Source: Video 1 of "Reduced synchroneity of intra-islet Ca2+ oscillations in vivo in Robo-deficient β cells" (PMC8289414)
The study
The authors use intravital microscopy in anaesthetised mice to film calcium in β cells of pancreatic islets inside the intact pancreas. They compare control mice with mice lacking Robo1 and Robo2 only in β cells, a model of altered islet architecture.

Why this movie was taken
It is a control recording (Robo wild type, carrying a β cell Cre driver). Red is H2B-mCherry, a lineage label in β cell nuclei. Green is GCaMP6s, a calcium sensor that brightens when intracellular calcium rises; it is delivered by an AAV8 virus under an insulin promoter, so not every β cell expresses it. Glucose was injected intraperitoneally and recording began once blood glucose was above 200 mg/dL. Two-photon z-stacks of eight slices, 8 µm apart, were taken at about 0.1 Hz for about 10 min; how the slices are combined for display is not stated. Single panel, clock in min:s (00:00 to 09:50), scale bar 100 µm.

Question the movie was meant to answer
How does the β cell calcium signal behave over time under raised glucose, and how does activity in different parts of the islet compare?

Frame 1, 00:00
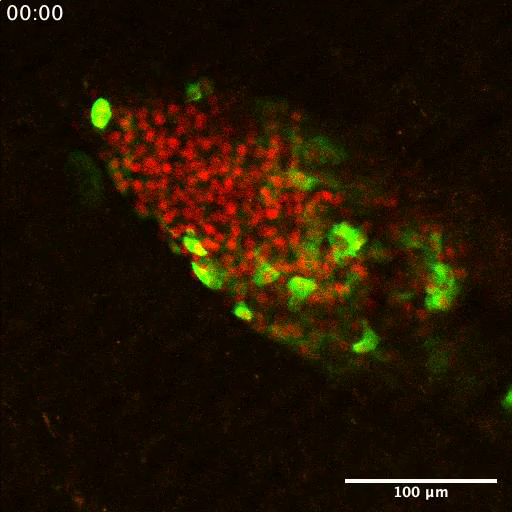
The β cells of this islet sit in a compact mass inside the living pancreas, still perfused by blood, with H2B-mCherry marking their closely packed nuclei. The surrounding exocrine tissue is unlabelled and dark. From other work, glucose entering a β cell is metabolised to ATP, which closes K-ATP channels; the membrane depolarises, voltage-gated calcium channels open, and the calcium that enters triggers insulin release. Gap junctions of connexin 36 pass depolarisation between neighbours, so β cells in an intact islet often oscillate together. With blood glucose already above 200 mg/dL, the recording asks whether calcium in this control islet pulses, and whether distant regions do so in step.

At this first moment GCaMP6s is intense in scattered cells, mainly along one edge and in the half of the islet away from its tapered tip, while most β cells near that tip carry nuclear label but little sensor signal. This need not mean they are silent: viral delivery is patchy, and one frame cannot separate calcium from sensor amount. Several bright cells show a dimmer nuclear area, as expected for a cytosolic sensor; the uniformly filled oval cell at the tip is possibly overexpressing it or calcium-loaded. Faint haze between the bright cells may be weakly expressing β cells at low calcium, and these will be the most telling if they brighten.

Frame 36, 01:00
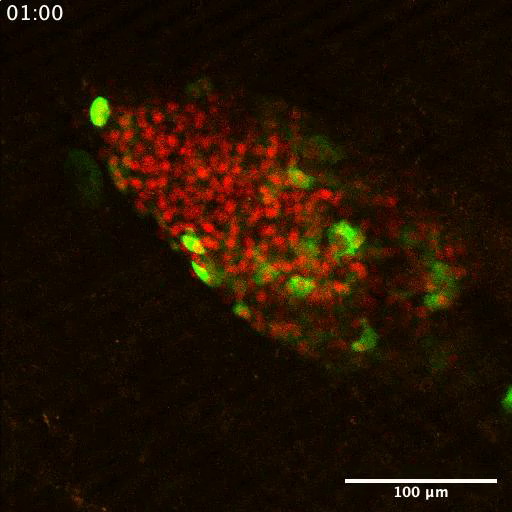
The β cells finish rising and then leave a high-calcium phase, with the far end going first. Between 00:00 and 00:10 GCaMP6s roughly doubles along the tip-half flank and brightens strongly in the upper interior, while the far end and lower edge are already high, so the recording probably opens on the last part of an upstroke. At 00:20 only some edge, flank and upper interior cells dim and then recover, while the far end and large interior cells hold; slight tissue movement explains that better than a shared pause.

The fall starts at 00:50. The far end, the cells on the lower margin and a small cell on the upper flank drop to about half or 60% of their range, while equally bright interior cells keep about 80% and the tip cell is unchanged. By 01:00 all but the tip cell are clearly lower, and the weak haze dims too. Nuclear H2B-mCherry holds, so focus loss or bleaching is an unlikely cause.

Probably voltage-gated calcium entry is declining as potassium channels open, and pumps clear calcium into the ER and out of the cell. A fall that crosses the islet within one or two 10 s samples fits gap-junction coupling, though one fall does not establish an oscillation. The tip cell's steadiness fits calcium overload or a saturated sensor, so it reports little about islet activity.

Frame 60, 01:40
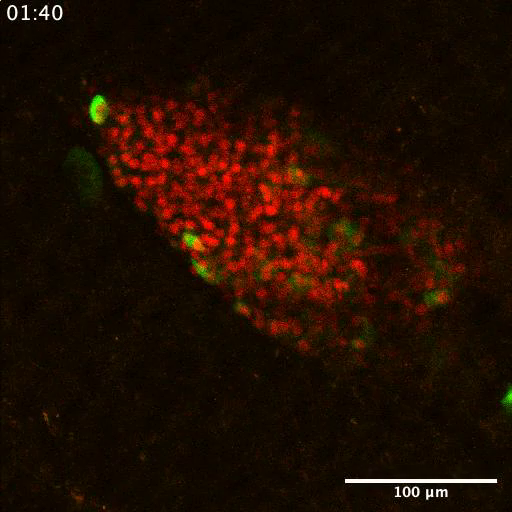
The β cells sink further into a shared low-calcium phase. GCaMP6s drops most steeply in the interior cells between about 01:00 and 01:20, then fades more slowly to 01:40 at the edge, in the interior and at the end away from the tip, and the haze between them thins too. H2B-mCherry nuclei stay sharp and the bright cell outside the islet holds its signal, so defocus or bleaching is unlikely.

The tip cell now dims as well, revealing its nucleus, so its earlier steadiness more likely reflected signal near the display ceiling than calcium overload; it probably follows the islet.

GCaMP6s decays within seconds, so a fall lasting tens of seconds probably tracks calcium itself. Bursts of electrical activity may be stopping as K-ATP channels reopen, with the ER slowly releasing stored calcium. No cell has rebounded yet, so an oscillation remains unproven.

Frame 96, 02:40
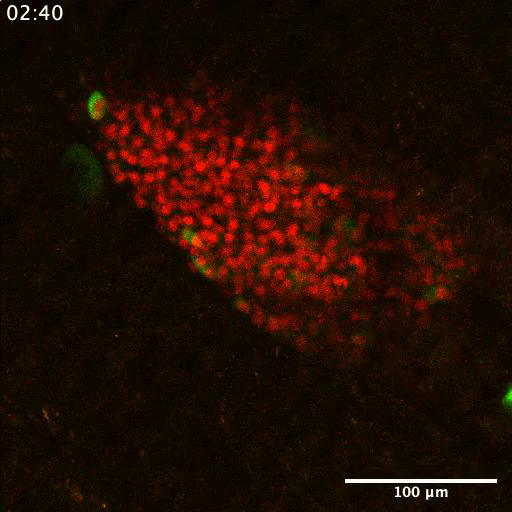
The β cells settle toward the bottom of their shared low-calcium phase. GCaMP6s fades in the edge cells, the interior and the end away from the tip, mostly before about 02:10, and then changes little. The tip cell dims alongside them and its nucleus stands out more clearly, supporting the idea that it follows the islet. H2B-mCherry persists, and the dim structure beside the islet and the bright cell outside it both hold their signal. The outside cell is mostly below the display ceiling, so its steadiness is probably real, although it is cut off by the edge of the recording.

The flattening suggests that calcium removal by SERCA and plasma-membrane pumps is coming into balance with the remaining entry and ER leak. β cells can fall silent even while glucose is high: in other work, slow metabolic rhythms periodically lower ATP/ADP and reopen K-ATP channels. That is probably happening here, though ATP is not measured and glucose could be drifting down. No region has restarted, so neither a pacemaker nor an oscillation is established.

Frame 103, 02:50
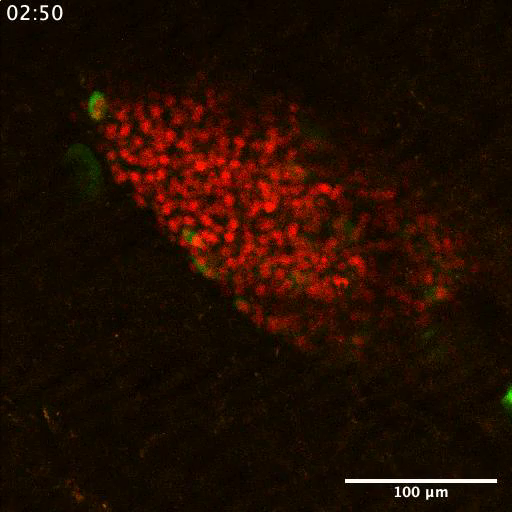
The β cells remain in their shared low-calcium trough across this single 10 s sample. GCaMP6s stays weak in the edge cells, the interior and most of the end away from the tip, and the tip cell still shows its nucleus clearly. Calcium entry and removal are therefore probably still close to balance, with most of the islet electrically quiet.

The one possible exception is a faint GCaMP6s patch that appears at the margin of the far end, where almost none was visible before. A few cells there may be starting to depolarise ahead of the rest, as expected if a more excitable region fires first and recruits its neighbours through gap junctions. However, the nuclear pattern and the dim structure beside the islet also change slightly, so a small tissue movement could have carried expressing cells into the imaged slices. A pacemaker would be supported only if this patch brightens further and neighbouring cells follow.

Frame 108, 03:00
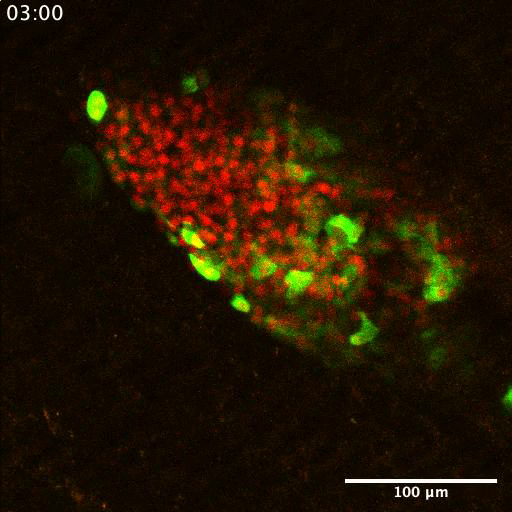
The β cells fire again together: within one 10 s sample, GCaMP6s leaps from trough to strong signal in the edge cells, the interior, the far end and the tip cell, some 250 µm away. The haze of weakly expressing cells brightens too, while the dim structure beside the islet does not and the nuclei stay in place, so calcium entry, not tissue movement, is the cause. The tip cell clearly follows the islet.

Calcium fell over more than a minute but returned in seconds. Probably K-ATP channels closed far enough for depolarisation to become regenerative, opening voltage-gated calcium channels, with gap junctions recruiting neighbours. A wave crossing the islet at about 25 µm/s or faster would look simultaneous here.

The far-end patch does brighten, but so does everything else, so the pacemaker idea remains only a hint. The rebound makes simple glucose decline less likely; regularity needs another cycle. Most tip-half cells still show little signal, probably from low sensor expression.

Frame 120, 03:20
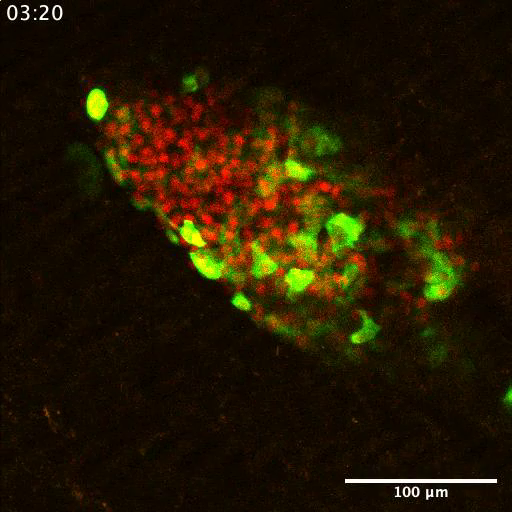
The β cells complete their upstroke and enter a sustained high-calcium phase, with the tip half and upper interior joining last. The far end, lower edge and largest interior cells had already covered most of their rise at 03:00 and gain little. By 03:10 GCaMP6s climbs mainly along the tip-half flank, in a cluster among the tip-half nuclei and in the upper interior, where signal at 03:00 was only about a quarter to a half of the way up; it then changes little to 03:20. Some tip-half cells therefore carry sensor and join in.

A late tip half fits activation spreading toward the tip, and with the faint patch at 02:50 this strengthens the case for a far-end lead. It is not proof: cells may differ in how fast calcium accumulates, and slices scanned at different moments could impose an order.

The plateau probably reflects bursts of action potentials keeping calcium entry balanced against pumping, as in other islets, though 10 s sampling cannot resolve the bursts.

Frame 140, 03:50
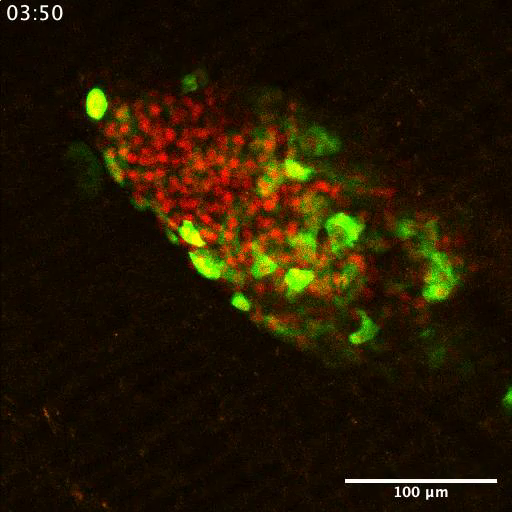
The β cells hold their shared high-calcium phase, and no region drops out. GCaMP6s stays strong in the edge cells, the interior, the far end and the tip cell through 03:50, about 50 s after the upstroke. Calcium entry therefore probably still nearly matches removal, and insulin release is probably continuing, though secretion is not measured here.

The weakly expressing cells, which are well below the display ceiling and so the better guide, show no shared sag: the upper haze and the tip-half flank are at least as bright at 03:50 as at 03:20, and the far end keeps the level it had at 03:20. Small dips in single cells are no larger than the differences caused by slight tissue movement.

In other work, pumping out the calcium load consumes ATP, while calcium also feeds back on metabolism; together these can gradually reopen K-ATP channels and end such a phase. The frames do not yet show that ending, so the period remains unknown.

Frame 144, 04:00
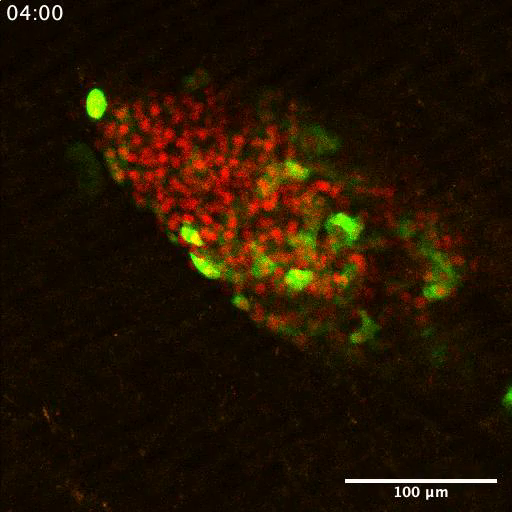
The β cells begin to leave their high-calcium phase, again with the far end ahead. Within one 10 s sample, GCaMP6s falls in the edge cells, the interior, the far end and the weakly expressing haze, while H2B-mCherry nuclei hold their places and the dim structure beside the islet barely changes. The far end and the lower-margin cells are down to about half of their range, and the small upper-flank cell and one lower-edge cell to about a third, whereas interior cells as bright as the far end keep about two thirds. The tip cell is almost unchanged, probably because it sits above the display ceiling.

Burst firing is probably declining as K-ATP channels reopen, with gap junctions helping to quieten neighbours together and pumps now outpacing calcium entry. The high phase lasted about a minute, and this fall begins roughly 3 min after the first. A repeated shared fall makes a slow, islet-wide oscillation much more convincing, though its regularity needs another upstroke. The far end also dropped first in the previous fall. In isolated islets the leading β cells depolarise first and repolarise first (PMC11820133), so these cells may be leaders, unless their slices are simply scanned later.

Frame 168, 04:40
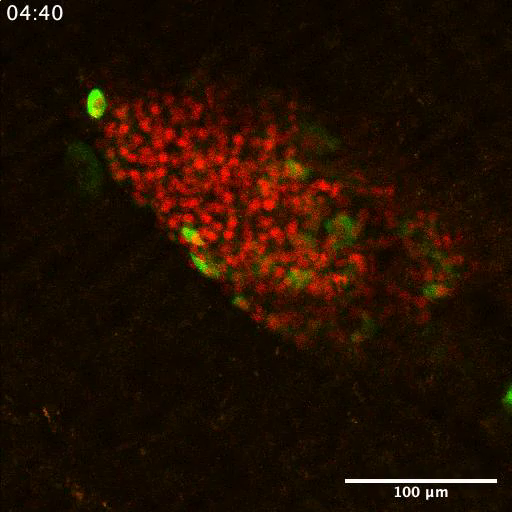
The β cells carry the second shared fall down toward a new trough, with calcium dropping over tens of seconds as in the first. GCaMP6s declines smoothly in the interior, far end and surrounding haze, with the strongest interior cells losing much of their signal by 04:20. The lower-edge cell nearest the far end is already dim at 04:00, whereas the bright edge cell nearest the tip and the tip cell stay strong longest, then dim by 04:40, when the tip cell's nucleus reappears. The dim structure beside the islet does not fade, so calcium decline remains the best explanation.

The late dimming of the tip cell and its nearest edge cell need not mean they fire longer: high expression near the display ceiling would delay a visible fall. A decline far slower than the sensor's own decay suggests bursts thinning out as K-ATP channels reopen, with ER leak slowing the return. The matching slow falls and one abrupt rise suggest an asymmetric, islet-wide rhythm, but its period still needs another upstroke.

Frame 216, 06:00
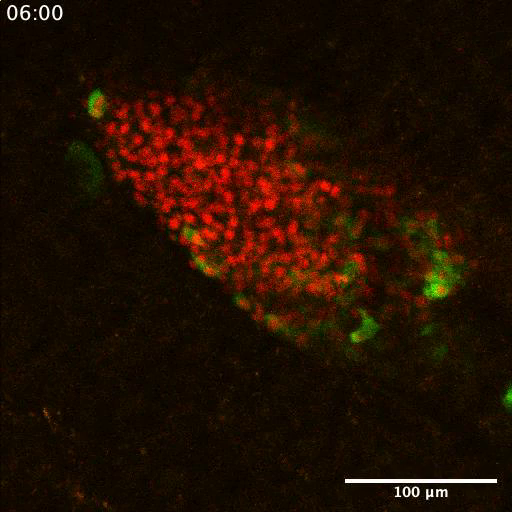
The β cells at the far end begin the next upstroke while the rest of the islet is still near its trough. GCaMP6s keeps fading everywhere until about 05:40, last in the edge and tip cells. By 06:00 it is strong in the far-end cluster and a cell on the neighbouring margin, with weaker signal along the adjoining flank and nearby interior. The edge cells, most of the interior and the tip cell, about 250 µm away, remain dim. H2B-mCherry nuclei hold their places, so movement is unlikely.

Rises near 03:00 and 06:00 match the roughly 3 min between falls and establish a slow oscillation, though two cycles say little about regularity. This is the best evidence yet for a far-end lead, echoing the patch at 02:50. Probably these cells are more excitable or better supplied with glucose. However, slices are scanned sequentially, so an upstroke caught mid-stack could mimic a lead; the tip half must follow to show spread.

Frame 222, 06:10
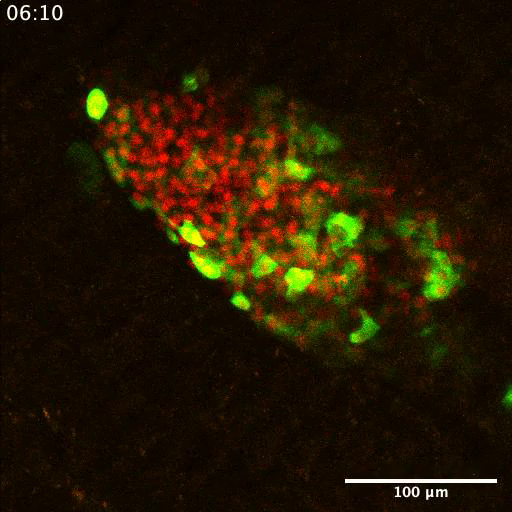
The rest of the islet joins the upstroke within one 10 s sample. GCaMP6s surges in the edge cells, the interior and the tip cell, and weaker signal appears along the upper flank and in the tip half, including a cluster among its nuclei that now stands out more than it did in the previous cycle. The far-end cluster and the margin cell near it, already about 60% of the way up at 06:00, complete their rise. The dim structure beside the islet does not brighten and the nuclear pattern largely holds, so calcium entry is the likely cause.

This order fits far-end cells depolarising first and recruiting neighbours through gap junctions. Covering about 250 µm within 10 s means roughly 25 µm/s or more, within the 20 to 200 µm/s reported for calcium waves in other islets (PMC3554663). Following one sample later does not by itself prove spread: if the upstroke was caught mid-stack, the remaining cells would appear late too. The late tip half in the previous cycle favours a real wave, but if the far-end cells lie in later-scanned slices, the same bias would recur.

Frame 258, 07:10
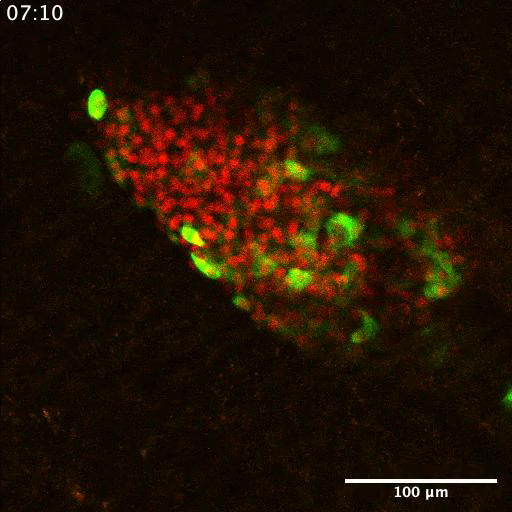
The β cells hold a third high-calcium phase for nearly a minute, then begin leaving it, the far end and lower edge again ahead. GCaMP6s stays strong in most of the interior through 07:00, when the far end has already slipped by about a tenth, and the lower flank and one lower-edge cell by about a quarter. By 07:10 every region is falling: the far end and lower margin are at about half of their range and most interior cells at about two thirds. The tip cell changes least, as in earlier falls, probably because it is near the display ceiling.

Several edge cells and a cell beside the tip half dim at 06:40 and recover at 06:50, while the largest interior cells and far end hold. The same cells flickered together at 00:20, so slight tissue movement explains this better than a local pause in firing, and it cannot account for the far-end fall.

Falls starting near 00:50, 04:00 and 07:00 now support a fairly regular period of about 3 min, with calcium high for a little over a third of it. That timing fits slow metabolic control of K-ATP channels, with gap junctions keeping cells together. The far end has dropped early in all three falls, as a leading group would, though sequential slice scanning could give the same order.

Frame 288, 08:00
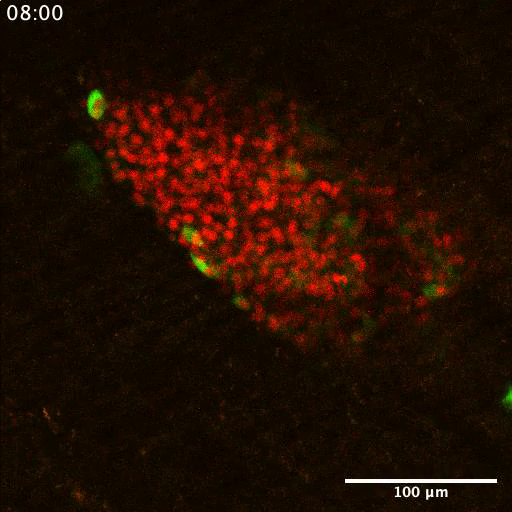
The β cells run down their third shared calcium fall, reaching near-trough levels by 08:00 over almost a minute, as in the previous two cycles. GCaMP6s drops most in the interior by about 07:40 while the far end fades alongside it, and the weak tip-half signal is nearly gone by then. The edge cells nearest the tip and the tip cell follow last, the tip cell's nucleus becoming clear again. H2B-mCherry nuclei and the dim structure beside the islet hold steady, so tissue movement contributes little to this decline.

Much of the apparent order reflects sensor brightness: weak cells reach the detection floor early and the brightest leave the display ceiling late. Once below it, the tip cell and its nearest edge cell decay as fast as most others, with a time constant of about 30 s. Brightness does not explain everything, because the far end and a bright lower-edge cell started down ahead of equally bright interior cells. That fits one coupled shutdown with a small lead, and burst firing probably dwindling as K-ATP channels reopen while ER leak slows clearance.

With this slow decay, calcium stays above trough for well over half the cycle. A 3 min rhythm predicts the next upstroke near 09:00.

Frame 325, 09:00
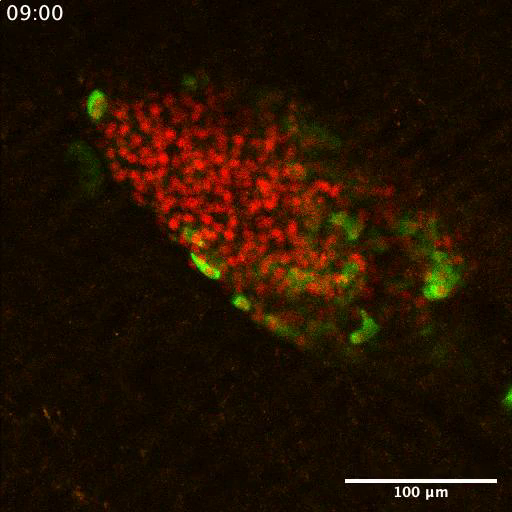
The β cells start a third recorded upstroke when a 3 min rhythm predicted it. Calcium drifts along its trough to 08:50, with only a slight further fade in the edge cells and far end. By 09:00 GCaMP6s has surged in the far-end cluster, the neighbouring margin cell, parts of the interior and two edge cells. Upstrokes near 03:00, 06:00 and 09:00 make the rhythm convincingly regular, as expected if slow metabolic cycling closes K-ATP channels until firing becomes regenerative.

Activation is again incomplete: the edge cell nearest the tip is still dim and the tip cell's nucleus remains clear. Two edge cells that were dim at 06:00 are already active, so this sample probably catches a later stage of the same far-end-first sequence. However, a weak patch on the upper flank of the tip half has also lit up, which a simple front moving toward the tip would not predict. A wave curving through depth, a second early site or sequential slice scanning could explain it.

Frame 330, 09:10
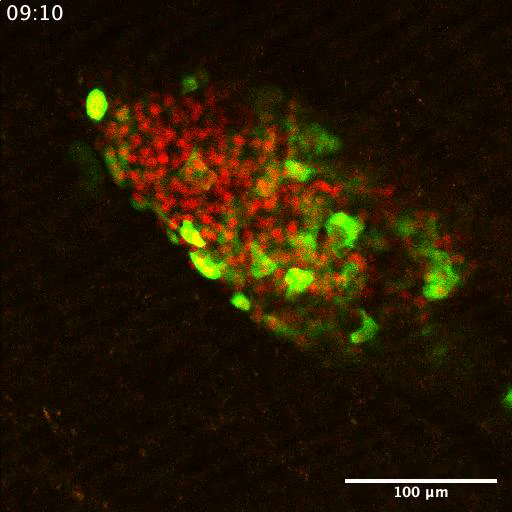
The β cells complete their third recorded upstroke as the regions that lagged at 09:00 join within one 10 s sample. GCaMP6s surges in the edge cell nearest the tip, the tip cell and several interior cells, and weaker signal emerges along both flanks and among tip-half nuclei, where one cluster is brighter than in any earlier cycle. The far-end cluster and neighbouring margin cell, already about three quarters of the way up, gain only the last quarter. H2B-mCherry nuclei hold their places and the dim structure beside the islet does not brighten, pointing to calcium entry, probably spread by gap junctions.

The early patch on the tip half's upper flank roughly doubles, so at 09:00 it was partway up while the tip-half flank opposite had barely begun. Several edge and interior cells looked only partly lit at 09:00 and fill out now, as expected if some slices were scanned before the upstroke and others after. That tempers 09:00 as evidence for a far-end-first wave. However, the upper-flank patch and the tip-half flank flicker together when tissue moves, which suggests similar depth, yet one rose before the other; scan order alone may not explain the sequence.

The tip-half cluster has grown from cycle to cycle, either because its calcium swings are enlarging or because slow tissue movement is bringing it into the imaged slices.

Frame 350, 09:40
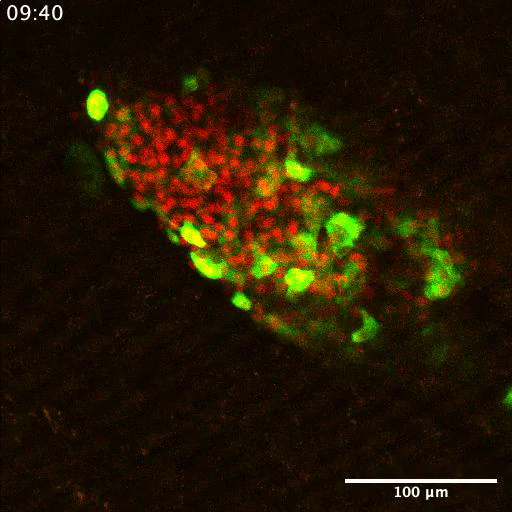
The β cells hold their fourth high-calcium phase, with no region leaving it by 09:40, about 40 s after the upstroke began. GCaMP6s stays strong in the far end, the interior, the edge cells and the tip cell, and the weaker haze along the upper flank persists, so calcium entry probably still matches pumping and ER uptake. The small upper-flank cell halves at 09:30 and the tip-half flank also dims, but both recover by 09:40 while the interior and far end hold steady. As at 06:40, slight tissue movement is likelier than a brief pause in firing.

Earlier high phases lasted about a minute, so this persistence fits the same 3 min rhythm, which predicts the next fall near 10:00 to 10:10, probably after the recording ends. The cluster among the tip-half nuclei stays bright, but many other tip-half β cells again show nuclei and little sensor signal. Low expression remains the likely reason, but these cells cannot be counted as either synchronous or silent.

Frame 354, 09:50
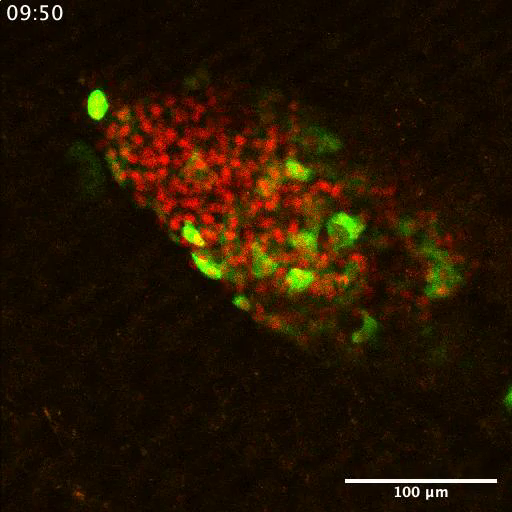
The β cells begin leaving their fourth high-calcium phase in this last sample, with the far end again ahead. GCaMP6s falls to about half of its range in the far end, the lower margin and one lower-edge cell, while most interior cells keep about 70 to 80% and nuclei become clearer within some signals. The tip cell stays bright, as early in previous falls, probably near the display ceiling. H2B-mCherry nuclei largely hold their places and the dim structure beside the islet barely changes, so falling calcium is the likelier cause. Movement may exaggerate the loss in the small upper-flank cell and some edge cells, which also flickered at 06:40, but the far end did not flicker then.

The fall comes 10 to 20 s before the last note predicted, a difference of only one or two samples, while upstrokes stay about 3 min apart. Probably K-ATP channels are reopening and gap junctions help the shutdown spread.

Overall, sensor-expressing β cells across this control islet pulse together under raised glucose. The far end runs ahead in the last two upstrokes and in all four falls, as leader cells do in isolated islets (PMC11820133), but sequential slice scanning remains an alternative, and the recording ends before this fall can be followed.

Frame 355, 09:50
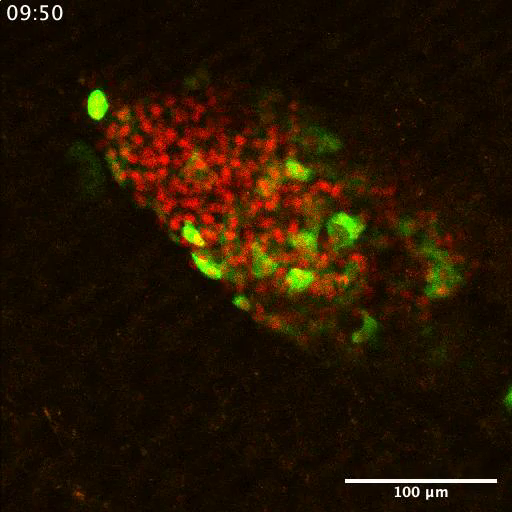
The β cells show no further change: the clock still reads 09:50 and every GCaMP6s signal and H2B-mCherry nucleus matches the previous frame, so this is the same sample repeated rather than a pause in calcium decline. The islet is left at the apparent start of its fourth fall, with the tip cell and strongest interior cells still bright.

The repeat cannot confirm that fall, which rests on one sample partly affected by tissue movement, although the far end, which movement disturbed least, lost about half of its range. In the far end the last three high phases lasted about 65, 70 and 55 s at half level, differences little larger than the 10 s sampling allows. The firmer conclusion remains a shared rhythm of about 3 min among sensor-expressing β cells, probably paced by slow metabolism and held together by gap junctions, neither of which is tested here.

